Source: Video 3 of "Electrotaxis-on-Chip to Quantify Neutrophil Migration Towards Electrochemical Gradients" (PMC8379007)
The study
The authors built a microfluidic chip with electrodes, in which a central cell-loading chamber is joined by 10 µm x 10 µm channels to four side reservoirs. They use it to test how dHL-60 cells (human HL-60 leukaemia cells differentiated with DMSO, a neutrophil-like model) respond to DC electric fields, alone or combined with a chemoattractant.

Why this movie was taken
It is the condition with two perpendicular cues. A 600 mV potential is applied, with the cathode side at the top (arrow EF, cathode marked -), and LTB4, a pro-inflammatory chemoattractant (100 nM), is in the reservoir to the right (arrow). Unstained cells are in the central chamber at lower left; channels lead up and right from it. The channels are fibronectin-coated. Bright-field, 10x objective, 37°C; the paper gives one image every 6 min for 8 h. No clock is printed, and some frames of the file are repeats. Scale bar 100 µm.

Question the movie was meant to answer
When an electric field and an LTB4 gradient are offered at right angles, which channels do the cells enter, and how does this change over time?

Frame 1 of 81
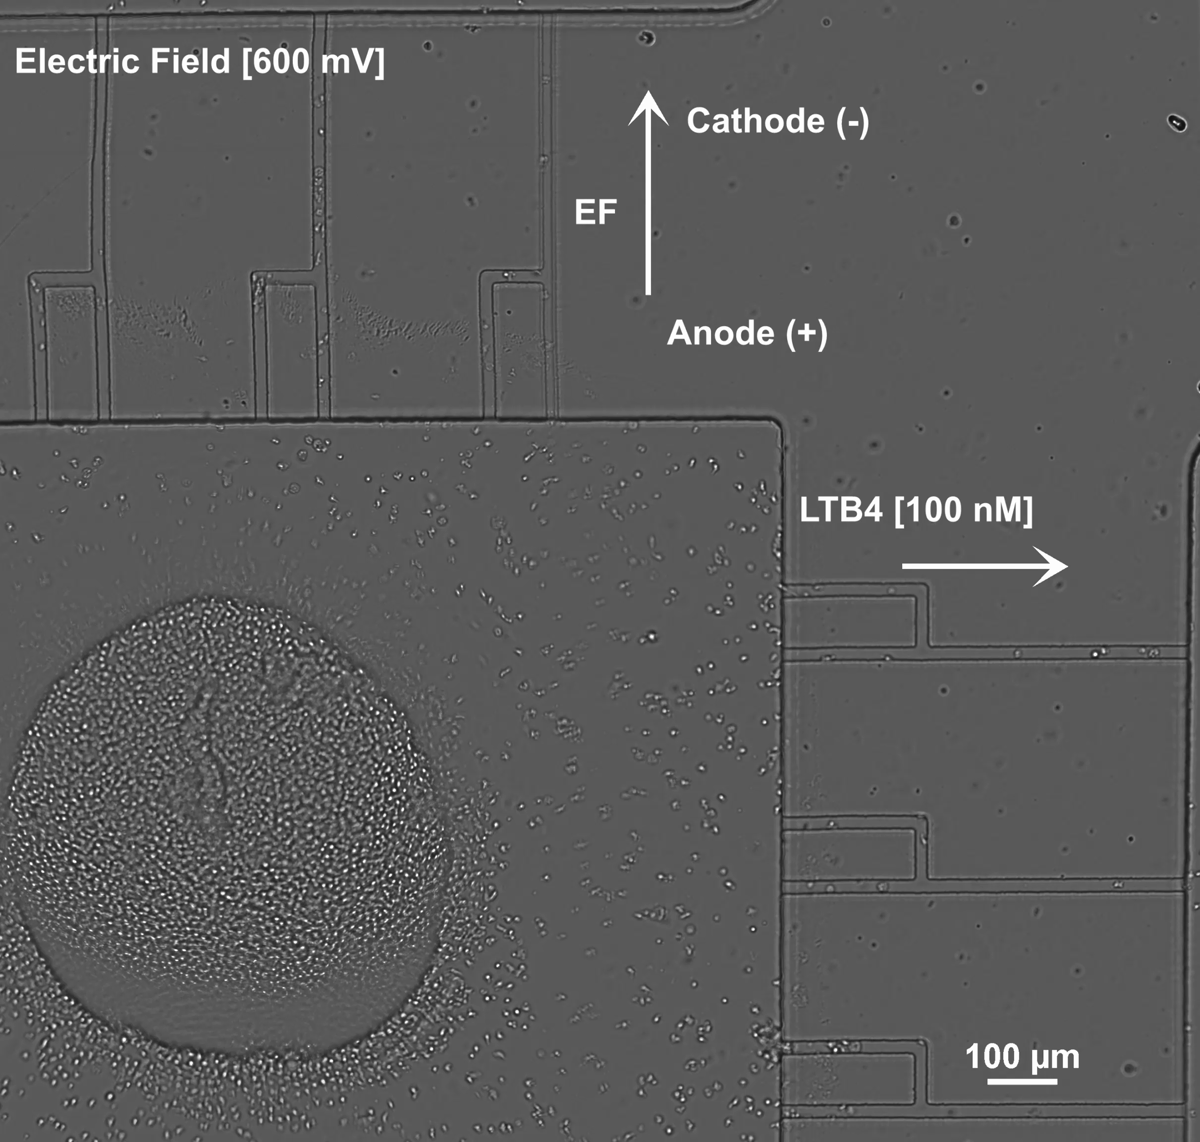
These dHL-60 cells are a neutrophil-like model that crawls by pushing out an actin-rich front and contracting its rear with myosin. Two cues can orient that front. In neutrophils, LTB4 binds the Gi-coupled receptor BLT1, and signalling through PI3K and Rac favours actin assembly on the side facing the source. How cells sense an electric field is less settled; it probably involves redistribution of charged membrane proteins or altered ion fluxes, and in other work neutrophil-like cells usually head for the cathode. Here the cues pull at right angles, so a cell's choice of channel reports which one dominates. The fibronectin-coated channels are nominally 10 µm wide, so entry probably takes some deformation, but single cells inside do not fill them, and each has a side loop near the chamber.

At this point most cells are still in the loading area, crowded within and around the round, port-like region, with others scattered singly across the chamber. They show no obvious shared orientation. Loading has not left the walls equal: a row of cells already touches the LTB4-facing wall and a clump sits at its lowest entrance, while the cathode-facing wall has fewer. Refractile bodies also lie in channels on both sides, notably the middle cathode channel, where some fill a loop corner; one frame cannot tell early migration from carry-in during loading.

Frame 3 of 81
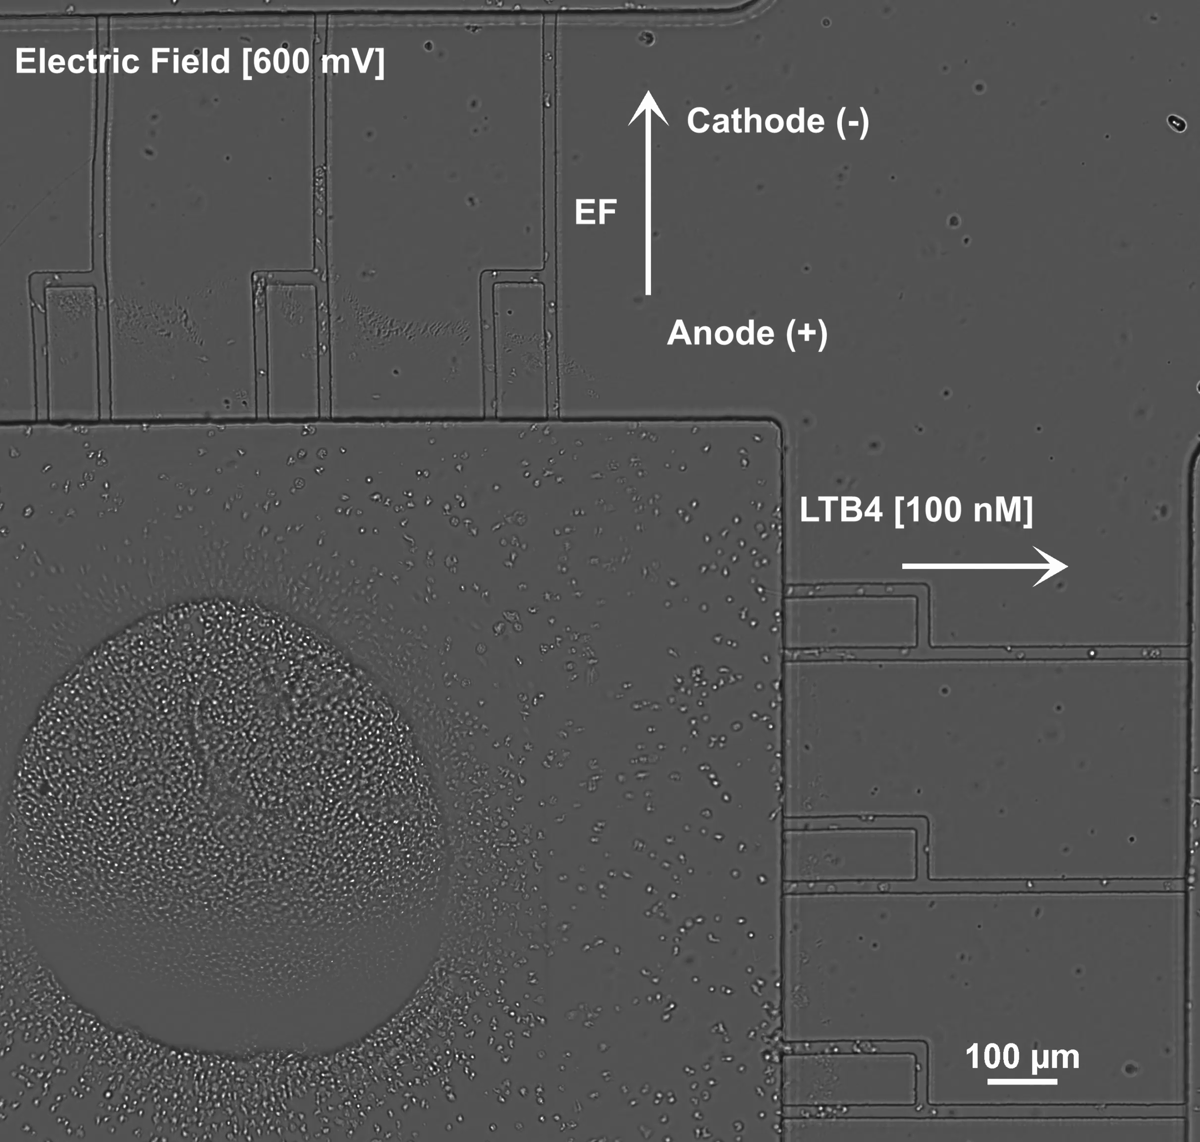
The cells are crawling, but they have not yet committed as a population to either cue. Over roughly 12 min, at the paper's nominal interval, the scattered chamber cells change places and many are elongated, as expected of polarized cells with an actin-rich front. They form no clear stream toward the cathode or LTB4.

Traffic appears on both arms. Refractile bodies, probably cells, now lie in the lower legs of the cathode channel nearest LTB4, where few were evident before. Those in the middle cathode channel have thinned and rearranged, so at least some were not fixed debris. Cells also occupy the LTB4 entrances, and a few bodies have appeared at the reservoir edge near the middle LTB4 channel, possibly cells that have crossed.

The slow population bias is probably because each cell must meet an entrance before squeezing in, perhaps while the LTB4 gradient is still developing. The blurring crowd in the port's anode-side part may reflect focus or settling, so it is not evidence of directed departure.

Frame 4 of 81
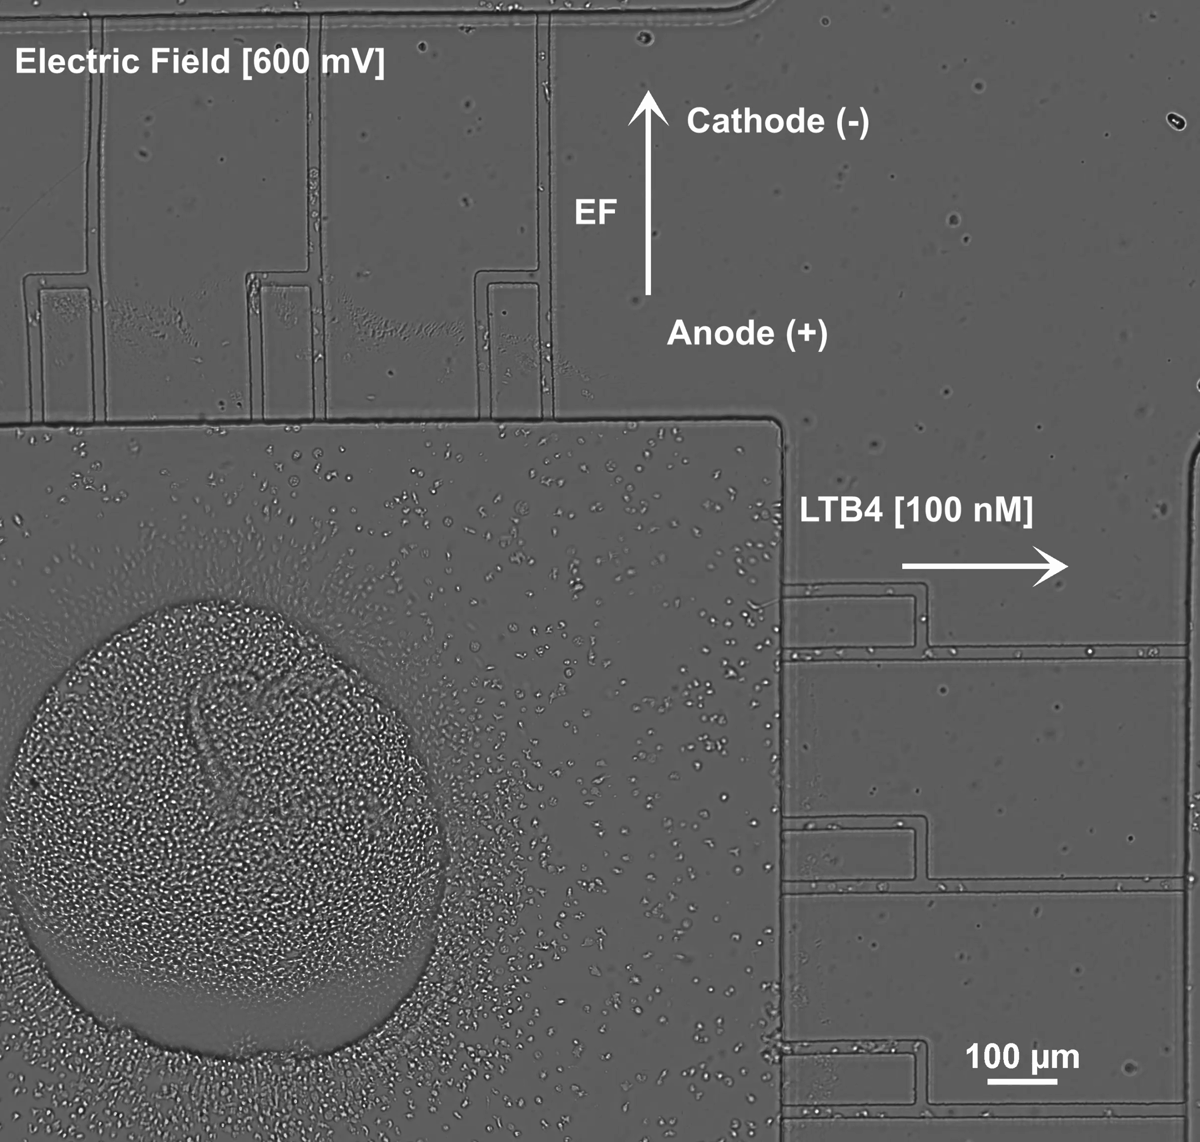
The dHL-60 population still has not chosen between the cues; the movement I can support is local, inside the channels and across the chamber. In the middle cathode channel, not everything is migrating. The bodies packed at the corner of its side loop have not moved since the first frame, and a large round body in the straight segment, with a smaller neighbour, has also stayed put. These are probably lodged or dying cells or debris, and cells behind them may be obstructed. In the cathode channel nearest LTB4 an elongated cell has crept toward the reservoir. On the LTB4 side, a cell now sits in the connecting leg of the uppermost loop, and bodies in the middle channel occupy different positions near the reservoir. With similar cells and one interval, I cannot pair most of them confidently or assign speeds.

The loaded crowd has not visibly depleted. Cells have reappeared across much of the port's blurred anode-side part, and the fringe on the cathode side is also clearer, favouring focus or settling over migration. The curved crease in the crowd is probably a fold or ridge in the cell layer, not a migrating stream.

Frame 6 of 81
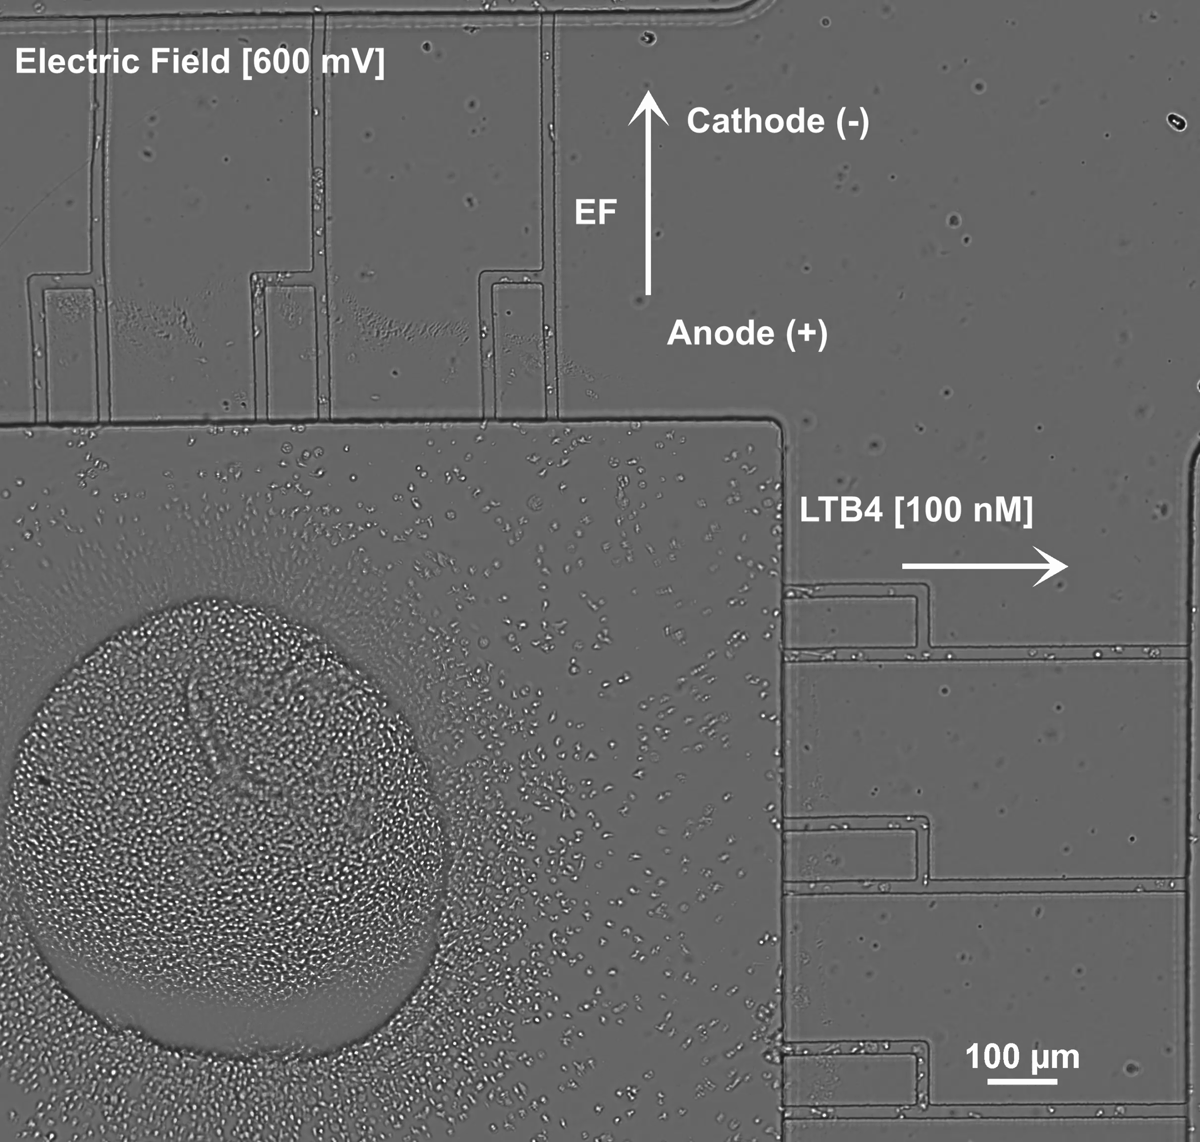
The dHL-60 cells are spreading out of the loading area, but neither wall yet shows a guided build-up. Cells thicken the zone around the port on both its cathode-facing and LTB4-facing sides, as undirected dispersal from a crowd would do. Cells touch the LTB4-facing wall in about the same numbers as at the start, so that row reflects how they were loaded and cannot be read as BLT1 signalling pulling them in.

Inside the LTB4 arm, some cells do keep going: the connecting leg of the uppermost loop has emptied, bodies lie at its mouth and along the straight channel beyond, and cells now occupy the connecting leg of the lowest loop.

The cathode arm shows movement the other way. In the channel nearest LTB4, an elongated cell has backed away from the cathode in two similar steps, about 70 µm in 12 min, or 6 µm/min. That is an ordinary crawling speed for these cells, and it means the field is not holding every front toward the cathode. The lodged bodies in the middle channel have not moved.

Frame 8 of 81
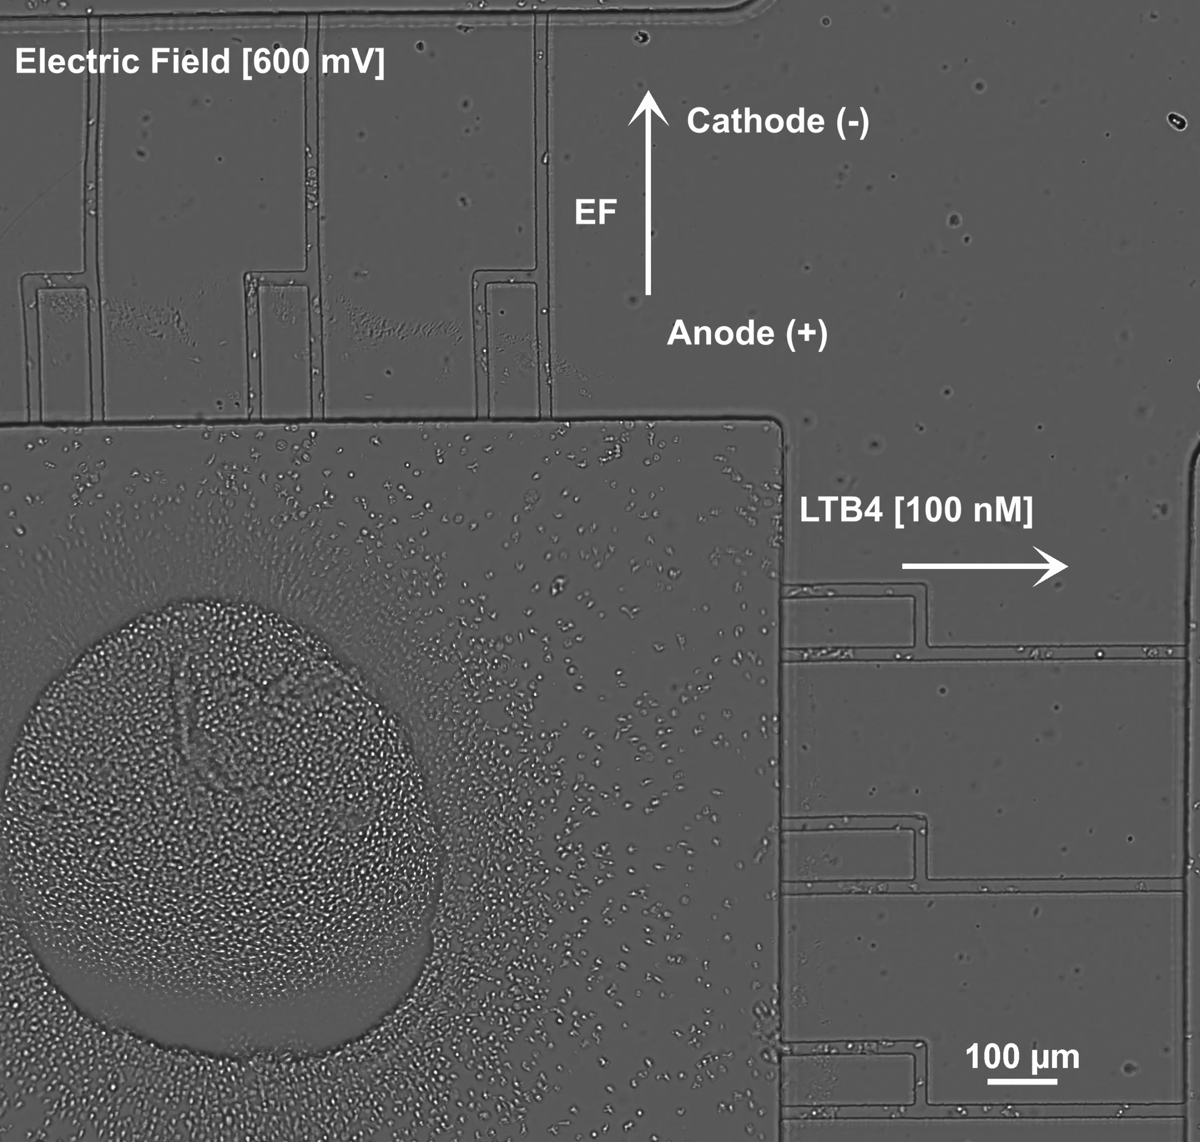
The dHL-60 cells are queuing to enter an LTB4 channel, which says more than their presence along the wall. A short train of cells occupies the entrance of the uppermost straight channel, and more lie just inside the loop mouth beside it. A queue like this fits BLT1-guided cells arriving faster than they can pass, although chance contact and wall-following could supply it. The row along the LTB4-facing wall and the clump at the lowest mouth are much as they were at the start, so they are not evidence of a growing bias.

The cathode arm has no matching queue but remains occupied. In the middle channel, cells are stacked against the chamber side of the lodged round body, so their standstill may be a blockage. In the channel nearest LTB4, the brightest body is closer to the chamber than the elongated cell seen two images earlier but farther out than the one in between, so I cannot say which way it is going.

Near the cathode-side wall, several cells have drawn into a small cluster. Elsewhere neutrophils release LTB4 that recruits neighbours, but simple cell-cell adhesion is an equally plausible explanation here.

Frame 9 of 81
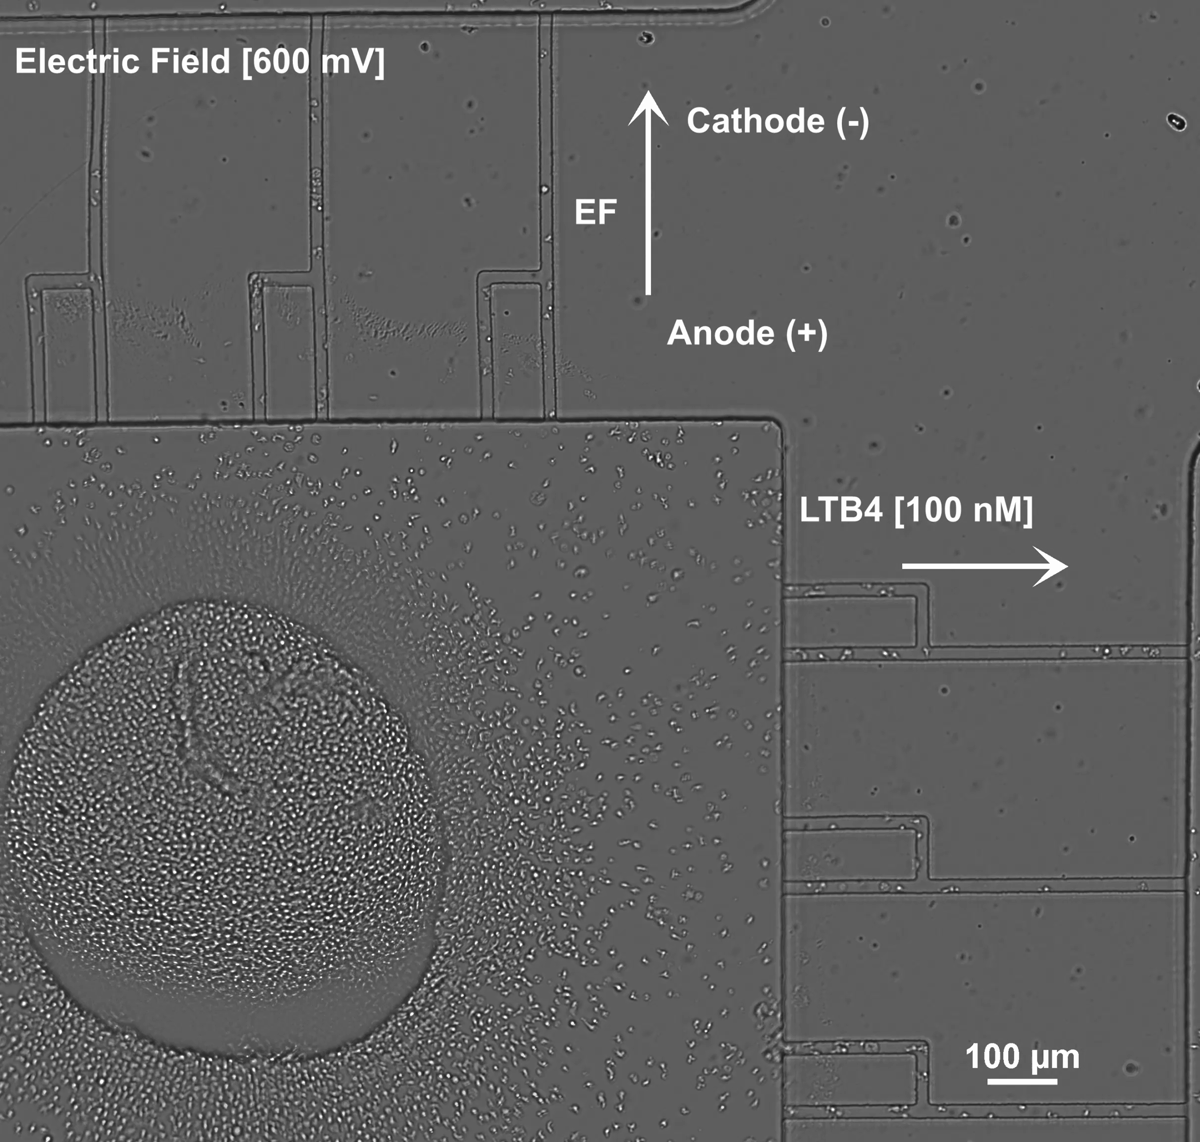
The dHL-60 cells that entered the uppermost LTB4 channel are now advancing along it, the first sign of transit there. In its loop, bodies near the mouth have given way to others farther along the leg. The train in the straight entrance has loosened, and bodies farther along that channel now lie nearer the reservoir. Confinement probably helps: in so narrow a channel a polarized cell mostly advances or reverses, and LTB4 favours the front facing its source. A cluster and a round, dark-rimmed body close to the reservoir have been there since the start, so they do not count as arrivals.

Cathode-side cells show no matching advance. In the middle channel, cells remain stacked behind the lodged round body. In the channel nearest LTB4, the brightest body now lies nearer the chamber, so any cathode-ward progress by that cell was not sustained, and a pair of small rounded bodies near the reservoir has not moved for several images.

The loaded crowd's apparent shift follows the port outline, so it is not mass migration.

